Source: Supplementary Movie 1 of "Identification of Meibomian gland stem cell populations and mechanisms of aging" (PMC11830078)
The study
The authors study Meibomian glands, the lipid-secreting glands of the eyelid, in mice. They use single-nucleus RNA sequencing, lineage tracing, genetics and live imaging of explants to ask which cells maintain the gland and what changes with age. Each gland has many acini joined by short ductules to a central duct.

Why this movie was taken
It is a check on the explant culture used for live imaging. The tarsal plate (the eyelid tissue holding the glands) was dissected from an 8-week-old KRT14:H2BGFP mouse and kept in medium at 37 °C with 5% CO2. H2B-GFP (green) labels chromatin, so it shows nuclei; all Meibomian gland cells are GFP-positive. Single panel, confocal, 10x objective; the methods describe maximum projections of z stacks at 3 µm steps. The red arrow points to a cell in the central duct and the yellow arrows to cells in acini. No clock or scale bar is visible in the frames supplied. The text mentions 60 min of culture and the methods one stack every 15 min, which does not fit 12 frames, so the frame interval is uncertain.

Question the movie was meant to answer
How do the cells and glands in the explant behave during short-term culture?

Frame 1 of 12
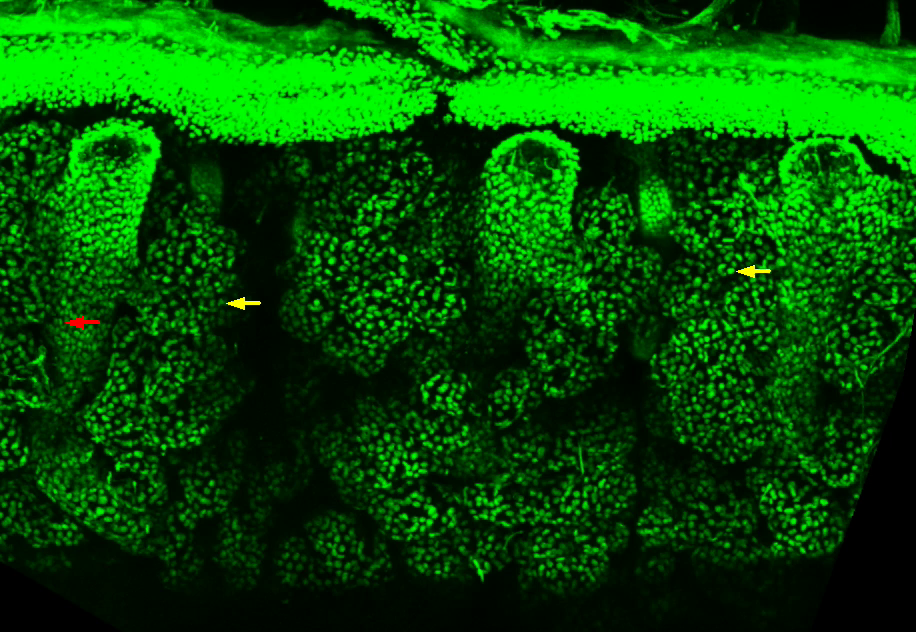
The tarsal plate holds a row of Meibomian glands, whose lipid, meibum, coats the tear film and slows its evaporation. In work on these and sebaceous glands, basal cells at the acinus rim divide, and their daughters move inward, fill with lipid and finally break down, so secretion consumes whole cells and needs constant replacement (PMC10047716). Ductules pass the product to a central duct lined by stratified epithelium, which opens at the lid margin. KRT14 is mainly a basal-cell gene, but H2B-GFP is stable enough to persist in differentiating daughters, which helps explain why nuclei are labelled throughout the gland.

At the start, the explant keeps this architecture. Three central ducts, packed with closely spaced nuclei, run from near the dense, strongly labelled epithelium that is probably the lid margin, and clusters of rounded acini flank them. Acinar nuclei sit farther apart, as expected if lipid-swollen cytoplasm separates them, although the projection overlays cells from several depths. Most nuclei look discrete, with no widespread fragmentation, so the tissue seems to have survived dissection without gross damage.

The marked cells may already be in mitosis. The duct cell's chromatin is a narrow, bright bar, shaped like a metaphase plate seen edge-on, and the right acinar cell's is compact and brighter than most of its neighbours. One frame cannot separate mitosis from a thin or dying nucleus. The test is whether these chromosomes separate in culture, and whether the glands keep their form and go on releasing lipid.

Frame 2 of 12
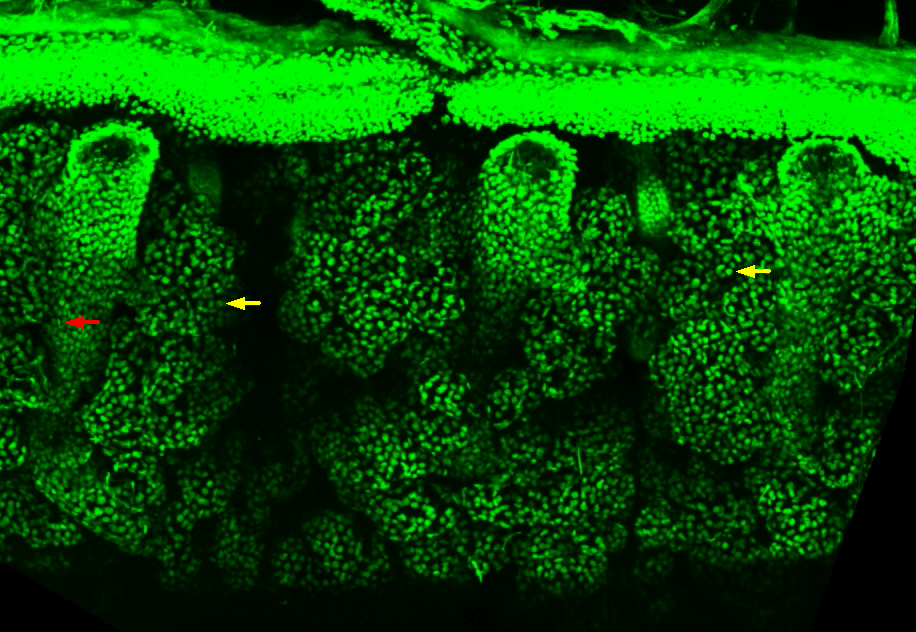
The glands keep their organisation over this first interval. Central ducts, acini and the dense epithelium beside them retain their shapes, and the marked cells remain within the same nuclear neighbourhoods. The three glands and the lid-margin epithelium all shift the same way by about a quarter of a nucleus's width or less. Movement shared by tissues this different is most simply drift of the whole explant, since a migrating cell would change neighbours and relaxing tissue would be expected to deform unevenly.

The marked duct cell keeps its narrow bar of condensed chromatin, which looks more sharply defined than before. A bar that persists and stays aligned fits chromosomes held at a metaphase plate better than a fragmenting nucleus. The right acinar cell's chromatin stays compact but is still nearly round, so its stage is unclear, and the left acinar cell's is faint and irregular. None has separated into two sets. Apart from these isolated cells, I see no wave of nuclear condensation or fragmentation, which argues against rapid, widespread death. H2B-GFP cannot show whether the cells are still making or secreting lipid.

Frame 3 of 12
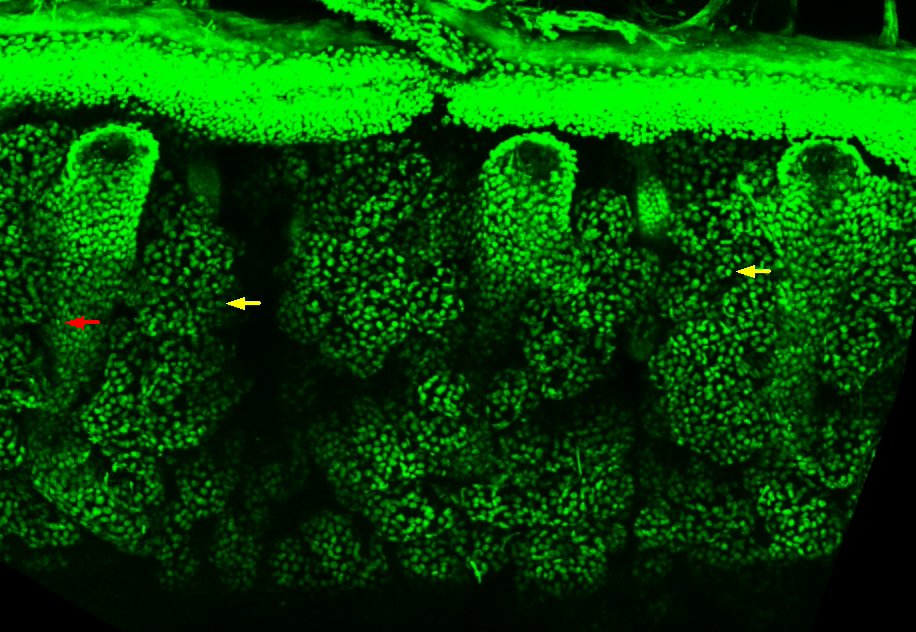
The marked right acinar cell now shows an elongated chromatin mass where it was nearly round before. Alignment of its chromosomes into a metaphase plate would produce this change, and so would a rotating plate coming into edge-on view. The marked duct cell keeps its own narrow chromatin bar in the same direction. The left acinar cell's chromatin is compact but faint, and none of the three has separated, so they look like cells in mid-mitosis, not completed divisions. In cells with an active spindle checkpoint, chromosomes wait at the plate until their attachments are made, which could explain the lack of further change.

The glands otherwise stay essentially static, with shifts of no more than about a seventh of a nucleus's width and no cells streaming along the duct or from acini toward it. Nuclei at the ends of all three central ducts become slightly fainter while the rims keep their outline. H2B-GFP is too stable to fall this fast by normal turnover, so a small change in imaged depth is more likely than a change in the cells.

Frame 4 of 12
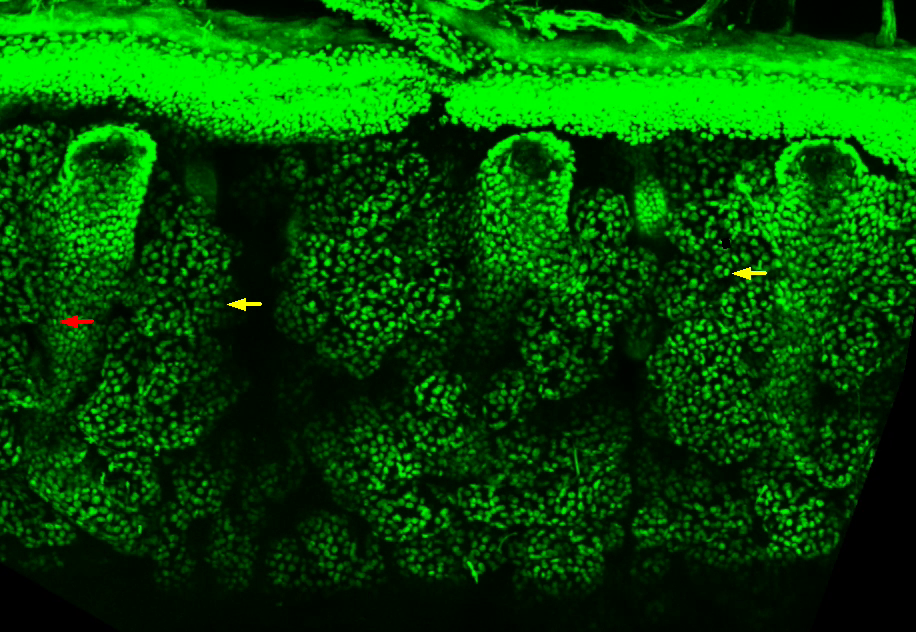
The marked cells stay in mid-mitosis while the explant makes its largest shift so far. The duct cell and the right acinar cell each hold a condensed bar of chromatin that keeps its direction, and the right cell's bar is now more clearly elongated. Bars this stable fit metaphase plates waiting for anaphase. No pair of chromosome sets has formed, and each cell stays among its original neighbours.

The glands and the lid-margin epithelium all move the same way, by roughly a fifth to two fifths of a nucleus's width. The left gland and its marked acinus move a little more than the right. Most of this is therefore drift of the whole piece, with a small uneven part that could come from soft tissue relaxing or tilting.

The nuclei at the ends of all three central ducts fade further, most at the left. Only the wall facing us is affected, while the bright rim of each duct keeps its place, which fits that wall slipping out of the imaged depth. Bleaching alone would be expected to dim the rim as well. Lipid production remains untested.

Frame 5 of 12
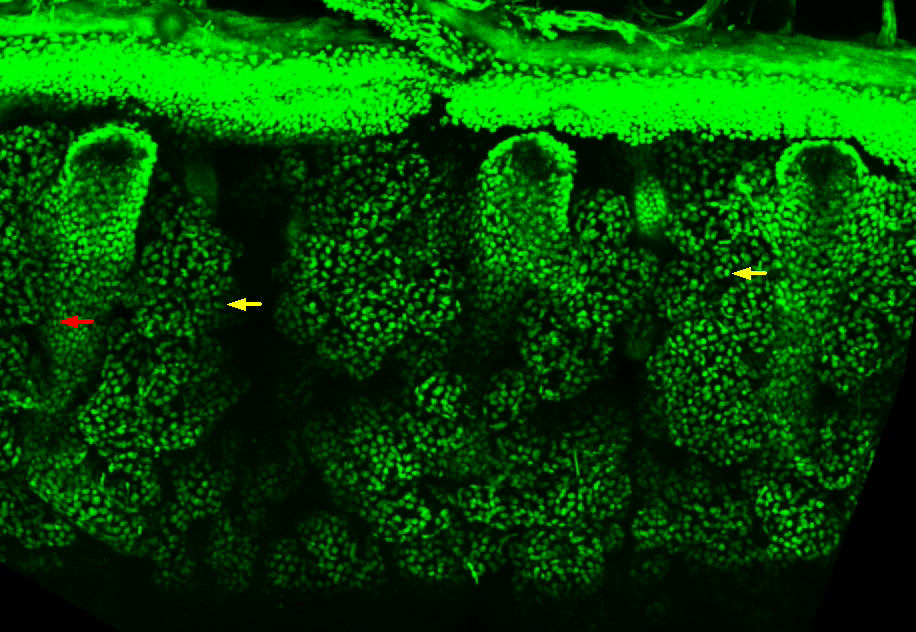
The glands appear to begin releasing material at the lid margin. Faint, rounded arcs appear in the dense epithelium just beyond the ends of the middle and right central ducts, and a round, dark-edged spot appears farther out, roughly in line with the left duct. Nuclei still show inside the arcs, so cells have not been lost. Droplets that bend light would give such edges, and their simultaneous appearance along three duct paths makes meibum more likely than stray bubbles, although lipid is unlabelled.

The marked duct cell's chromatin bar dims and starts to tilt, as a turning metaphase plate would. The right acinar cell holds its plate unchanged, and neither cell has separated its chromosomes. All keep their neighbours, and the sideways drift has almost stopped.

Nuclei facing us at the ends of all three ducts fade further by similar proportions, while the bright epithelial rims keep their outlines. A duct is an epithelial tube, so this pattern would arise if the imaged depth slipped from its near wall toward its interior, where a lumen or flattened, keratinising cells would contribute few nuclei. Widespread loss of wall cells should leave gaps or debris, and neither is evident.

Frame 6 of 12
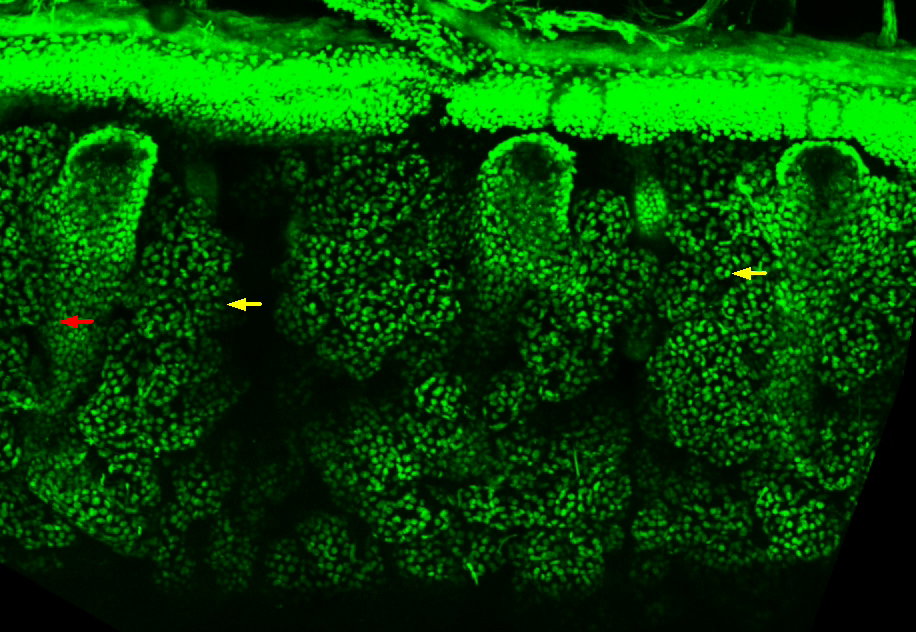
The glands seem to push meibum outward through the lid margin. The faint arcs beyond the middle and right central ducts grow into long, dark-edged outlines that reach away from the ducts across the dense epithelium, the middle one advancing by about five nuclear widths and the right one by about three. The shadow in line with the left duct darkens. Nuclei remain visible inside the outlines and the epithelium's borders are not displaced, so this is material bending light on or within the exit path, not cell loss. Outward growth from two duct ends at once fits lipid leaving the orifices better than bubbles settling from the medium, although lipid itself is unlabelled.

The marked duct cell's chromatin bar turns by roughly 60 degrees within this interval while its neighbours stay put. A metaphase plate rotating with its spindle would do this; spindles in mouse epidermis are also thought to turn during metaphase (PMC6959978). The right acinar cell holds its plate. Neither has entered anaphase. Near-wall duct nuclei fade further while the duct outlines stay in place, extending the probable depth shift.

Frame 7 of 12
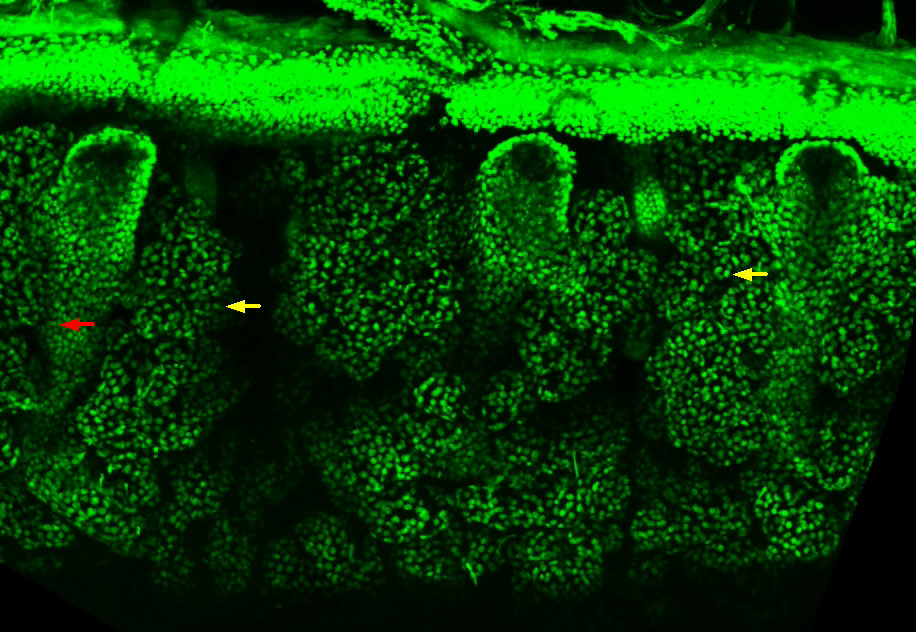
The glands' released material moves on and is apparently replaced. Beyond the right duct, the outline leaves the duct end and becomes a smaller, darker ring at the outer edge of the epithelium, so the droplet has probably travelled outward. Beyond the middle duct, the long outline is gone and a smaller arc sits close to the duct end, as expected if one droplet left and the next began to emerge, though one droplet drawing back would look similar. A wedge-shaped shadow now dims a strip of epithelium in line with the left duct. Nuclei reappear where the edges had been, so the epithelium beneath was not lost or rearranged. All three glands now have shadows along their exit paths, which favours meibum.

The marked duct cell's chromatin bar completes a turn of about 90 degrees from its starting direction and stays undivided. The right acinar cell's bar is also intact, and both acinar cells keep their neighbours. The movement shared by the tissues is only a small fraction of a nucleus. Chromosomes are therefore condensed but not separated, and I see no spread of condensation that would suggest dying tissue.

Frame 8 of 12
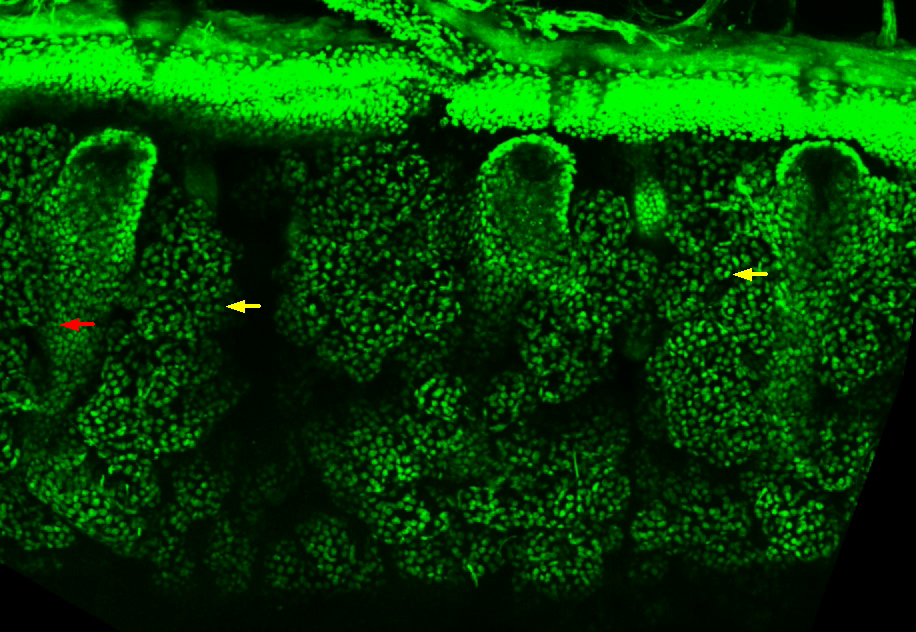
The middle gland's droplet advances outward again. Its arc beyond the duct end extends across the whole epithelium to the outer edge, leaving a dimmed strip in which individual nuclei can still be made out. The ring opposite the right duct widens and reaches a little farther out, while the shadow near the left duct narrows. Growth directed away from the ducts, repeated at the middle one, strengthens the case for meibum being expelled in successive droplets. The nuclei within the strip show that something bends or blocks the light and that the epithelium has not been remodelled.

The marked right acinar cell keeps its chromatin in a tight, tilted plate. The left acinar cell's chromatin draws into a more compact, rounder mass, as it might if its chromosomes gathered or the plate turned. The duct cell keeps its newly oriented bar. None shows two chromosome sets yet, so all three still look like cells before anaphase. The left marked acinus shifts by about a fifth of a nucleus's width and the right one hardly at all, too little to count as migration.

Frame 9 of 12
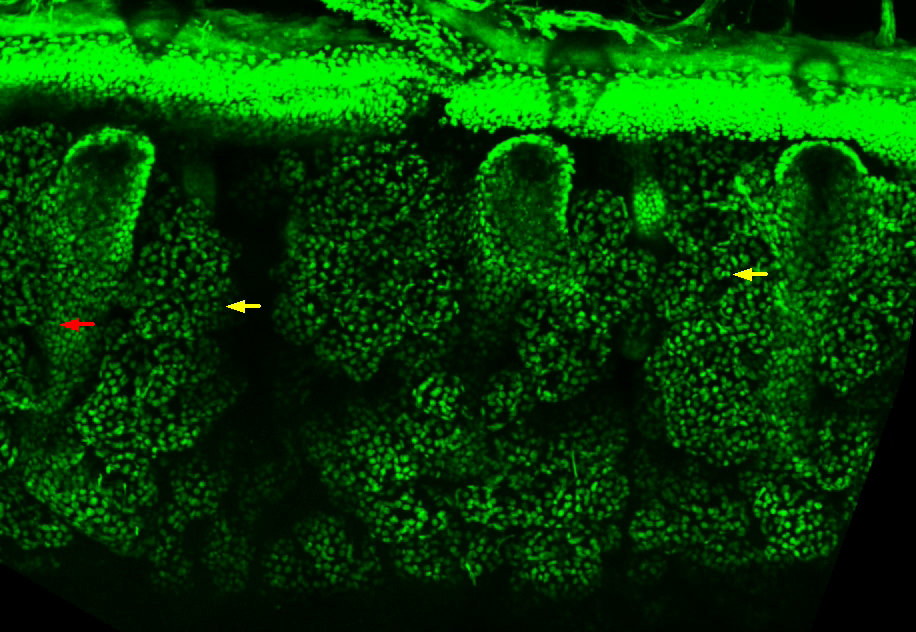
Two marked acinar cells enter anaphase in this interval. The right cell's compact plate is replaced by two bright chromatin masses about 0.7 of a nuclear width apart, separated at a steep angle to the plate's long axis, as sister chromosomes pulled to opposite poles should be. The left cell's single rounded mass likewise becomes two small, dense spots a similar distance apart. Each pair is even in size and takes the place of its parent, which argues against fragmentation, where pieces are usually uneven. Acinar cells in the explant can therefore still complete chromosome segregation, the step by which basal cells replace those lost in secretion. The marked duct cell keeps its bar undivided.

Droplets also enlarge at the lid margin. The one opposite the middle duct bulges past the epithelium's outer edge, and the one opposite the right duct becomes a larger, rounder ring. Smooth rounding suggests surface tension, and alignment with the ducts favours expelled meibum. The glands and lid margin shift together by a quarter of a nucleus or less, slightly more on the left, so the whole explant drifts again.

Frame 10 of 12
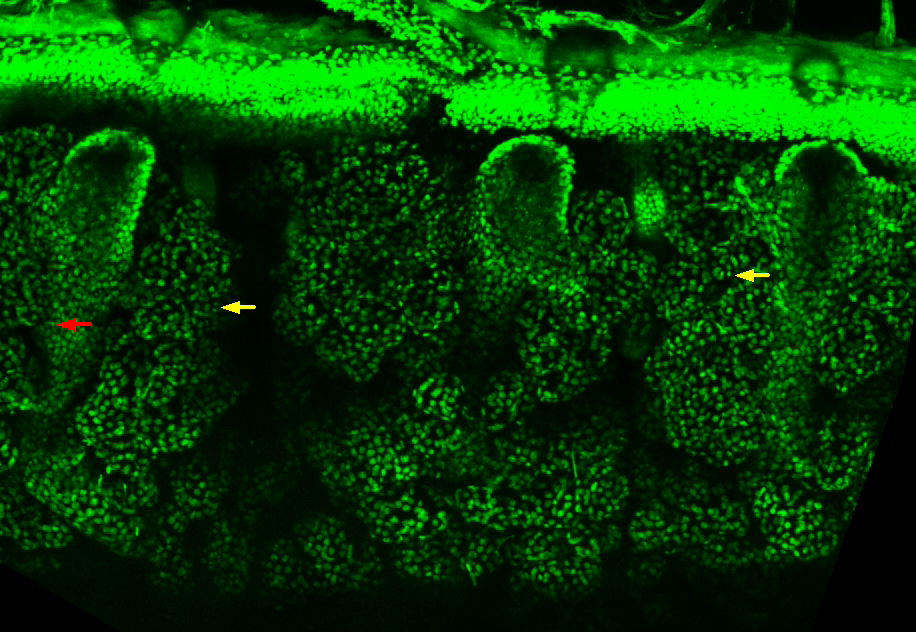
The two dividing acinar cells move their chromosomes farther apart. In both, the spacing between the sister masses grows from about 0.7 to 0.8–0.9 of a nuclear width, and a dark gap now separates them cleanly. Anaphase spindle elongation would do this, and two intact sets moving apart along one line are not what a collapsing nucleus would give. The marked duct cell still has a single bar. The daughters stay within their acini beside the same neighbours, so each division adds cells locally and no migration is needed to explain the change.

The glands stay almost still, since the shared drift has paused. At the lid-margin surface, the outline opposite the left duct becomes paler inside and its tip reaches back into the epithelium, while the larger ones opposite the middle and right ducts barely change. Droplets resting at the surface after expulsion would look like this. Near-wall duct nuclei continue to fade with the rims in place, which still points to depth.

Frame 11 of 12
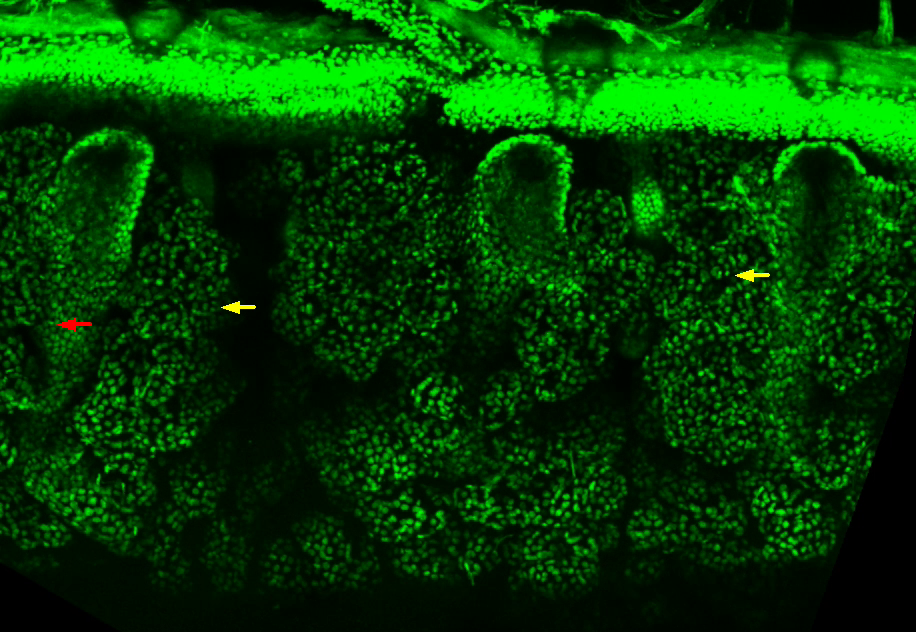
The sister chromosome masses in both dividing acinar cells stay apart. Their spacing remains about 0.8–0.9 of a nuclear width, so the rapid separation of the last two intervals has levelled off, as expected when anaphase gives way to telophase. The masses remain compact and have not re-formed rounded nuclei, and the cell boundary is unlabelled, so cytokinesis cannot be judged. The marked duct cell keeps its single bar, still turned about 90 degrees from its first position.

All parts of the explant shift the same way by about a sixth to a quarter of a nucleus's width, the right gland and its marked acinus as much as the left. This is drift of the whole piece, not migration or local yielding.

The droplet opposite the right duct spreads slightly farther out, and a faint new outline lies nearer the duct end behind it, perhaps the next droplet. The droplet opposite the middle duct still dims a strip of intact epithelium. The near-wall nuclei of all three ducts fade a little more while the bright rims persist, continuing the earlier loss. The source of the lipid and metabolic health remain untested.

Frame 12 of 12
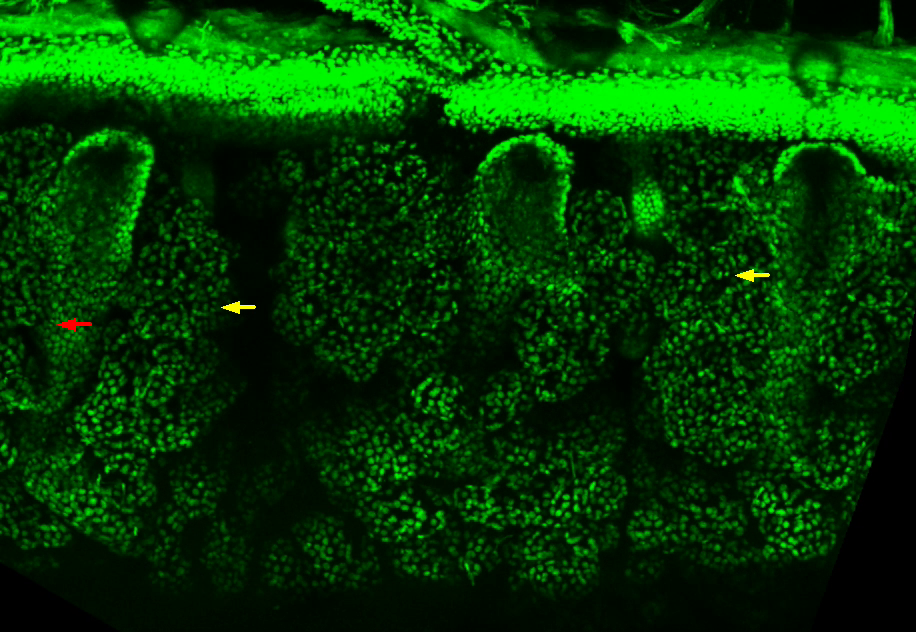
The marked duct cell probably enters anaphase at the end of the movie. Its bar of chromatin is replaced by two spots about half a nuclear width apart, one on each side of where the bar lay. That is the expected axis for a plate that had turned before dividing. The signal is dim and there is no later frame to confirm it, so this is less certain than the two acinar divisions, whose sister masses remain separate.

The middle gland's droplet clears the lid-margin epithelium and lies beyond its outer edge as a broad, dark cap. The strip it had dimmed fills in with nuclei, too abruptly for regrowth, so the epithelium was intact throughout. Opposite the right duct, a new outline grows between the duct end and the older droplet, which suggests that more material is leaving behind it.

The ducts and acini finish with their outlines intact. Across the sequence, the explant's cells continue to divide and the glands appear to expel meibum, which supports using it for short-term live imaging. Release of material already stored would look the same as secretion of new lipid, so synthesis remains untested.

